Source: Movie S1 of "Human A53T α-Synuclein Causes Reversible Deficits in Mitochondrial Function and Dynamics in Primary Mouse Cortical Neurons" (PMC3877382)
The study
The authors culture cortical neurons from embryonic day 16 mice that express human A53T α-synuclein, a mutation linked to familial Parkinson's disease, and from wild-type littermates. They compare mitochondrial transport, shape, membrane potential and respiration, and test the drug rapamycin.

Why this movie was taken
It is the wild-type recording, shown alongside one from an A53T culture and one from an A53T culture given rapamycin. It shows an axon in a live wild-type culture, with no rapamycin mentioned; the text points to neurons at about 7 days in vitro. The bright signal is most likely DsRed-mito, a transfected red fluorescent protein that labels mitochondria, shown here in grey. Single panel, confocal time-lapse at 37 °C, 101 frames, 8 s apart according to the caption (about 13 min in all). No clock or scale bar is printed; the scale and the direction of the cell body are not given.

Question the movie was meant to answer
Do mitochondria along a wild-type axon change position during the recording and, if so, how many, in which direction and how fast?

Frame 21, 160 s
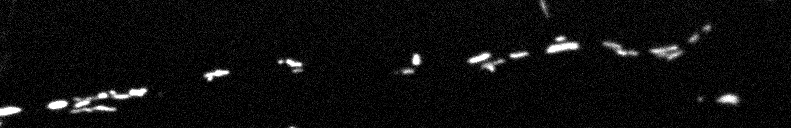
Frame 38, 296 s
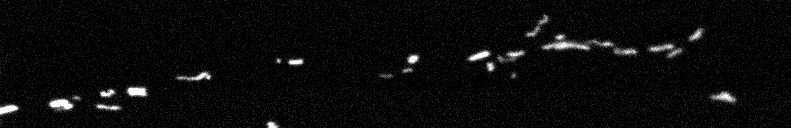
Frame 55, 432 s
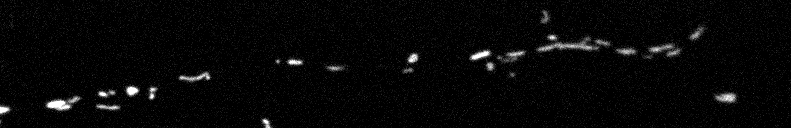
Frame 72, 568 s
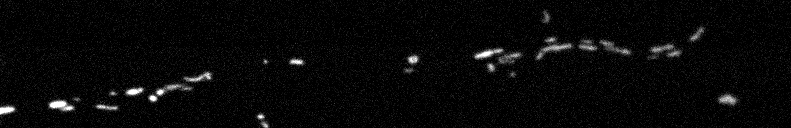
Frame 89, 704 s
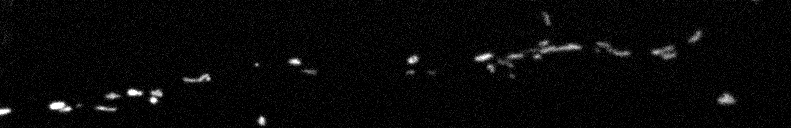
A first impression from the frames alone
A tiny punctate mitochondrion stays fixed while larger ones slide onto it and leave. Seen: at 136 s a small oval stands clearly apart beside a larger body. From about 176 to 432 s the two form one bent shape. By 504-520 s only a small body remains, at almost exactly the 136 s position relative to the lower parked rod. Another elongated mitochondrion covers it at about 680-752 s and leaves, and the small body is there again at 776-800 s. A bump at the same place before 136 s is probably the same organelle. Inference: the bent body was two mitochondria in contact for minutes, and the smallest is the best anchored. Repeated fusion and asymmetric fission at a fixed site would look the same. The usual picture of small means mobile fails here.

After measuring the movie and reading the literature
Tiny parked mitochondrion remains as larger ones pass
In one nerve fibre, a very small mitochondrion was found back within about 3 pixels of its place after each of three passes by other mitochondria, although it shifted 6 pixels just before one pass and its identity through the overlaps is inferred; this looks like ordinary behaviour for parked mitochondria.

Axonal mitochondria in culture are either parked or moving, and movers must get past parked ones. The first reader picked out a very small mitochondrion in the crowded left cluster that seemed to hold its place while larger ones came and went.

What cannot be tested comes first. One unconverted label cannot show whether two touching mitochondria exchange contents, and nothing here marks an anchor. Fusion and tethering remain inference.

The small body itself is real and recurs at one place. After 3 of 3 passes that can be measured on both sides (frames 58-63, 69 and 84-97) it is back within about 3 px, raw or corrected with other parked bodies. Its signal relative to the lower rod falls slowly, with no significant step at the crossing (-2±5%) or at the last visit (+8±6%). In frames 97-99 the last visitor can be seen leaving with the small body still behind. The simplest account is one parked organelle overlapped by others.

Several measurements go against the original wording. It shifts 6 px to the right over frames 54-57, just before the main crossing, and returns by frame 65. Its vertical gap to the rod changes by about 2.5 px, and the rod is a bad reference at frame 18 because a visitor lies along it. The large neighbour was beside it from the beginning; through frames 31-57 the bent shape is fitted much better by two blobs than by one. The small body is unresolved in frames 58-62, frame 63 shows a thin bridge, and it dims faster than the rod. Repeated uneven fission or an identity swap is therefore less likely, not excluded.

The wider claim, that the smallest is the best anchored, fails here. Another small body on the same axon slid about 32 px during the movie, and size and step are almost uncorrelated over all bodies in three movies, on a rough test. In mouse cortical axons short mitochondria are normal and elongated ones can still travel (PMC6258764); in fly axons stationary ones are larger on average (PMC4705540), which one example cannot overturn.

The general event appears in both other movies, at least once in each, and in the source paper's own wild-type kymographs, where thin moving tracks run past broad stationary ones (Fig 1D). The authors left organelles undergoing fusion or fission out of transport measurements and do not discuss this one. It is an ordinary example; the displacement and return, seen once, is the only unusual detail.

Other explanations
1) Repeated fusion and uneven fission at one site, about 12%. For: bent shape, thin bridge in frame 63. Against: no significant signal step at either tested visit, -2±5% and +8±6%, so each fragment would need a matching brightness; two-blob shape kept in frames 31-57. Brief contact with little exchange would be invisible.
2) Identity swap, about 12%: the punctum was carried right at frames 55-57 and the later body is a fragment or the visitor seen at x 92 in frame 57. For: 6 px shift, unresolved frames 58-62. Against: same brightness trend and place; that visitor is elongated.
3) Drift, focus, splicing: about 1%. Two parked references jitter by a few px; no repeated frames.
4) A DsRed-bearing remnant or other granule instead of a functional mitochondrion: cannot be tested with one channel.

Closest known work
Nearest, PMC4705540 (opened at keyword passages): Drosophila larval axons; stationary and moving mitochondria meet, fuse and divide, or movers 'simply pass by' (authors' model); bleached stationary ones recovered abruptly as movers passed. Same: a parked organelle outlasting visits. Different: fly; exchange tested. Stationary ones averaged about 77% larger than moving ones, an average that one small parked body neither refutes nor tests.
PMC6258764 (opened at keyword passages): mouse cortical axons; short mitochondria are the norm, elongated ones still travel, about 91% of controls immobile at 21 DIV. Size alone does not set motility there.
PMC4930613 (not opened, abstract): syntaphilin/DISC1 anchoring, a possible mechanism, untested here.
Source PMC3877382 (opened). Left as new: only this one example, with its displacement and return.

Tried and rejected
Lower rod as sole position reference: a visitor lies on it in frames 10-25 and its ends creep. Total upper-row signal across the crossing: saturated pixels and a visitor entering in frame 57. Brightness equalisation as a fusion test: punctum near blur limit, neighbours saturated. Size against step over all bodies: near-zero correlation, limited by jitter. 'Smallest is best anchored': a second small body travelled 32 px. Whether Fig 6A wt is Movie S1: spacing did not fit by eye, left open.

